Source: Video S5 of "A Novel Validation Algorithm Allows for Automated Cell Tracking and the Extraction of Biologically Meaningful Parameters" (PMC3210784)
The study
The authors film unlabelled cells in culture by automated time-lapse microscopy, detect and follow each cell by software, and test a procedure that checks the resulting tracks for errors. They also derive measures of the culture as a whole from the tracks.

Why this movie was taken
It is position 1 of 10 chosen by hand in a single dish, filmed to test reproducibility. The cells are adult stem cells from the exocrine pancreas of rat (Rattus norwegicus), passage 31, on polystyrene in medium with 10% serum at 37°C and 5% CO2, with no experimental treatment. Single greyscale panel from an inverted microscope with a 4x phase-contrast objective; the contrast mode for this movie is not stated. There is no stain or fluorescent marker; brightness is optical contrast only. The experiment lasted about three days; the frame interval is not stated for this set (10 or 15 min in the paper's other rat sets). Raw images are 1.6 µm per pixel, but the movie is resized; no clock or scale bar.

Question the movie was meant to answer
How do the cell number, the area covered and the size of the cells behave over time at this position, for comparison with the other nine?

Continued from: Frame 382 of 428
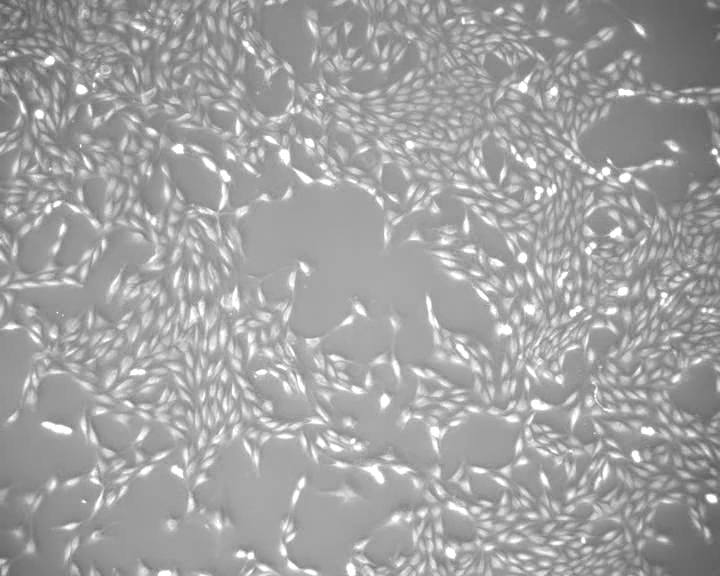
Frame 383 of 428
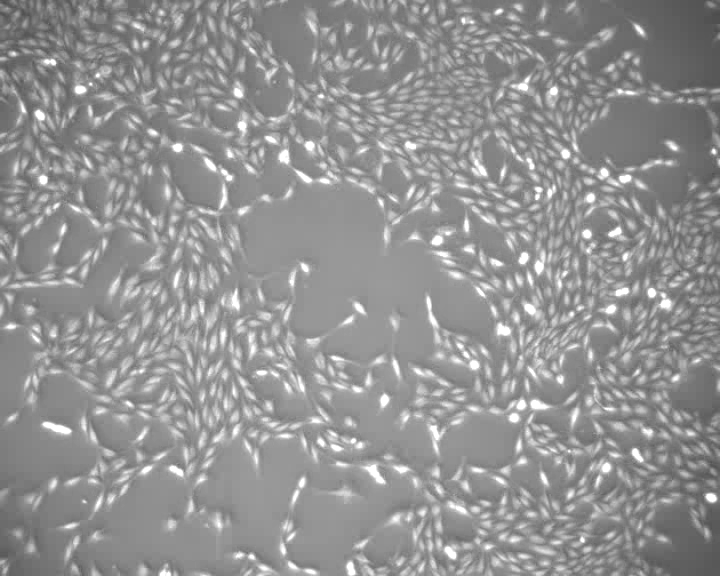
Within the packed right-hand bundle, cells are entering and leaving mitosis at once, so the number of bright round cells barely reports how many divisions are under way. Several spread cells beside the ring-shaped pocket, in the bundle's interior and along its lower edge became compact balls within this interval. A cell that was round became two-lobed, probably late anaphase or cytokinesis, as did one in the upper-left corner.

Meanwhile, several pairs, including the beaded row below the upper-right pocket, have lengthened and begun to flatten. The whole frame is dimmer here, so their shape, not their lower brightness, is the evidence that they are living sisters; these re-adhere quickly after cytokinesis and should take longer to regain full length.

Interphase neighbours hold their places and alignment even beside newly rounded cells, so a rounding cell's withdrawal barely disturbs the sheet. The central gap's margin does not visibly advance: number rises through divisions, whereas covered area hardly changes. The merged lower-left body remains undivided.

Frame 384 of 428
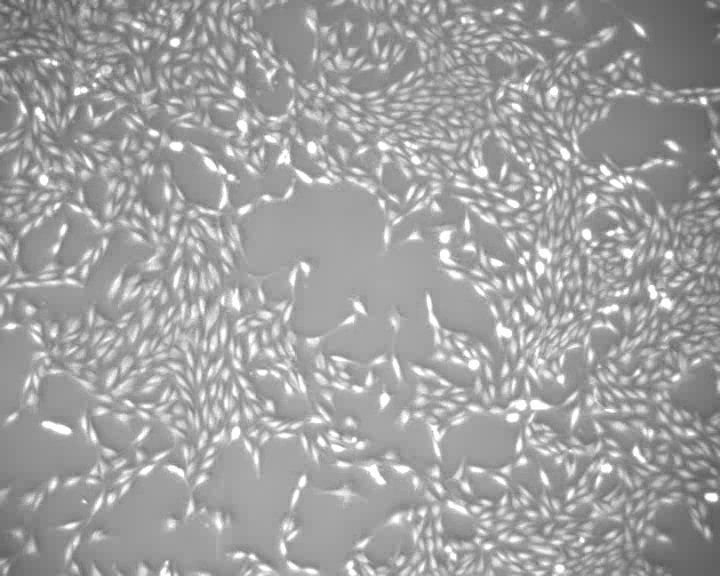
Mitosis keeps turning over in the packed right-hand bundle, with cells finishing division while others nearby begin it. The row along the lower edge of the upper-right pocket advances together: one round cell there has become oval, and a two-lobed one has separated into a short chain of bodies, so that local group still looks loosely matched in cycle timing. At the bundle's lower right, two more round or oval bodies are now two-lobed, probably in cytokinesis, while pairs that were two-lobed have separated and dulled, as expected of re-adhering daughters.

Cells also enter mitosis: spindles beside the elongated pocket and at the right margin of the central gap pulled in to bright balls, the latter with a tail still attached. That gap-edge withdrawal leaves the margin's outline essentially intact, so neighbours probably hold the edge. Number therefore rises while coverage barely changes; the merged lower-left body remains undivided.

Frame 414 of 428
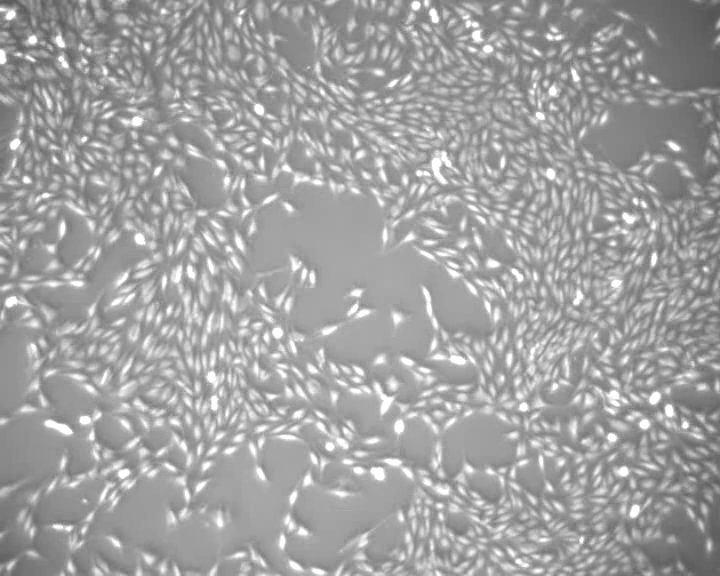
The culture keeps dividing, at roughly 1450 to 1650 attached cells, but more slowly: over this stretch number rises at a rate nearer one doubling in 20 or more hours than the 13 to 17 hours seen at mid-density (at about 10 min per frame). Crowding may be starting to act, although missed cells in dense sheets could explain part of it. The row below the upper-right pocket respread early, confirming living daughters. The spur beside it then lengthened and arched round into neighbouring cells, enclosing a small round pocket. Short-range spreading thus subdivides gaps before filling them.

In the right-hand bundle, earlier mitotic cells quickly flattened into a more uniform sheet, and small pockets shrank more slowly as cells filled in. At its tip, renewed rounding early in the interval left cells very narrow and tightly packed. Crowding plus division probably keeps reducing local mean size. Late on, round bodies appeared across the lower right, probably another mitotic wave.

Cells reaching from the central gap's lower margin now partly close off its base, but its core stays bare. Spreading neighbours have nearly reached the merged lower-left body, which remains undivided.

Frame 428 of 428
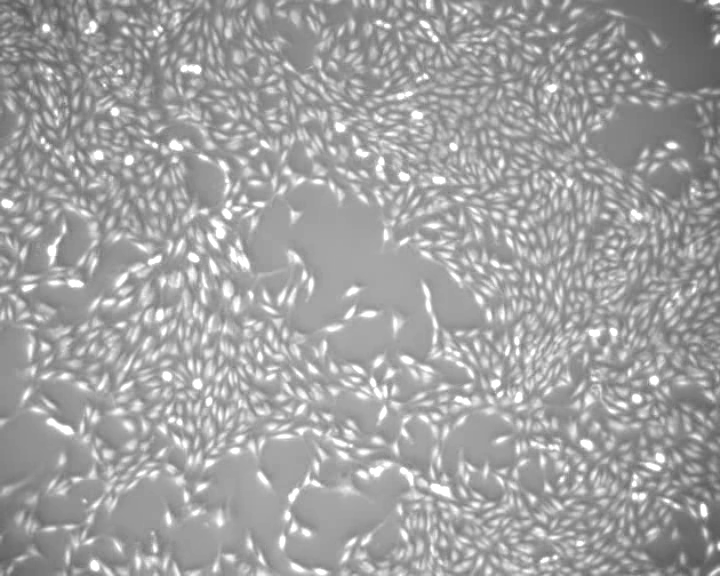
The culture ends the movie still proliferating, at roughly 1550 to 1800 attached cells, growing more slowly but with no plateau. The lower-right mitotic wave was real: most round bodies there split and dulled within a few frames, as re-adhering sisters do. A new row below the right-hand bundle went from round cells to a string of small bodies just as quickly. Meanwhile, fresh round cells appeared late above and left of the central gap, so the waves continue locally. In the left-hand pocket, a spindle rounded and divided, and its probable daughters stretched end to end across open ground.

Spreading is slower: small pockets lose area at their edges, but the central gap keeps its core and the merged lower-left body remains undivided.

Overall, roughly 18- to 20-fold growth implies a mean doubling time near 17 hours if filming lasted three days, ignoring edge crossings. Coverage has risen from about 5% to between 70 and 80% of the surface, about 16-fold. Mean area per cell therefore ends close to where it began or slightly lower, as crowding offsets the earlier spreading.

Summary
(Times assume about 10 min per frame, which fits a three-day film.) Adherent spindle cells proliferate by repeating one cycle: slow elongation, abrupt mitotic rounding, division, then quick re-adhesion and slower spreading. In one trio, rounding to separated daughters took about 8 frames (frames 98–106). Daughters mostly stay close, probably so that lineages grow as clusters.

At the start, 80–90 isolated cells covered about 5% of the plastic. By frame 108 (18 h), roughly 140 cells formed pairs and small chains. Growth then quickened. By frame 261 (43 h), 520–560 cells had joined into aligned streams covering nearly 30%, with local bursts of rounding and division. By frame 362 (60 h), 1100–1250 formed sheets around open pockets. The movie ended (71 h) at roughly 1550–1800, with round cells still appearing.

Small pockets were bridged and filled, while the central gap shrank at its edges but kept a bare core. Visible loss was minor: a few round bodies vanished, and at least one cell was lost at the boundary.

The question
Largely answered for this position. Cell number rises throughout (frames 1, 108, 261, 362, 428), roughly 18- to 20-fold: slower in the first 18 h (doubling near 24 h), fastest in the middle (13–17 h), then slower again after about frame 362 (over 20 h, though missed cells in dense sheets may exaggerate this), without a plateau. The fraction of cells that are bright and round also falls, from about 6–7% to 2%, but early counts include loose round bodies. Covered area rises about 16-fold, to 70–80% of the surface depending on the threshold.

Mean covered area per cell stays nearly constant, perhaps rising slightly to mid-movie and falling about 10% in the packed phase. That small fall is within counting error. Individual cell outlines would need proper segmentation, and one position cannot show reproducibility.

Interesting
1. Neighbours often divide in bursts (upper-left trio, frames 98–106; upper-centre patch, frame 261; right-hand bundle, frames 382–384). Shared ancestry or local signalling could match their cycles. Clustering is moderately certain, its cause is not. Compare division times of tracked sisters, cousins and unrelated neighbours with shuffled controls.

2. The lower-left bright body was first one spindle, which rounded and divided near frame 62. Its daughters stayed joined end to end for about 125 frames (21 h), collapsed together within one frame (187–188) and respread as one large body that showed no division to the end (about 40 h). Incomplete cytokinesis producing a binucleate cell would explain the merger; a seam near frames 296–309 means two tightly stuck cells remain possible. The sequence is certain, fusion is not. Label nuclei and membrane, and stain for DNA content and senescence.

3. Cells kept dividing in packed sheets while the adjacent central gap kept its bare core. Smoothly arched edges suggest cohesion or tension restrains dispersal; sparse seeding and weak motility are alternatives. The persistence is certain, tension is a guess. Cut edge cells by laser and measure recoil, inhibit myosin II or block cadherins, and image EdU with YAP to test whether the late slowing is contact inhibition.

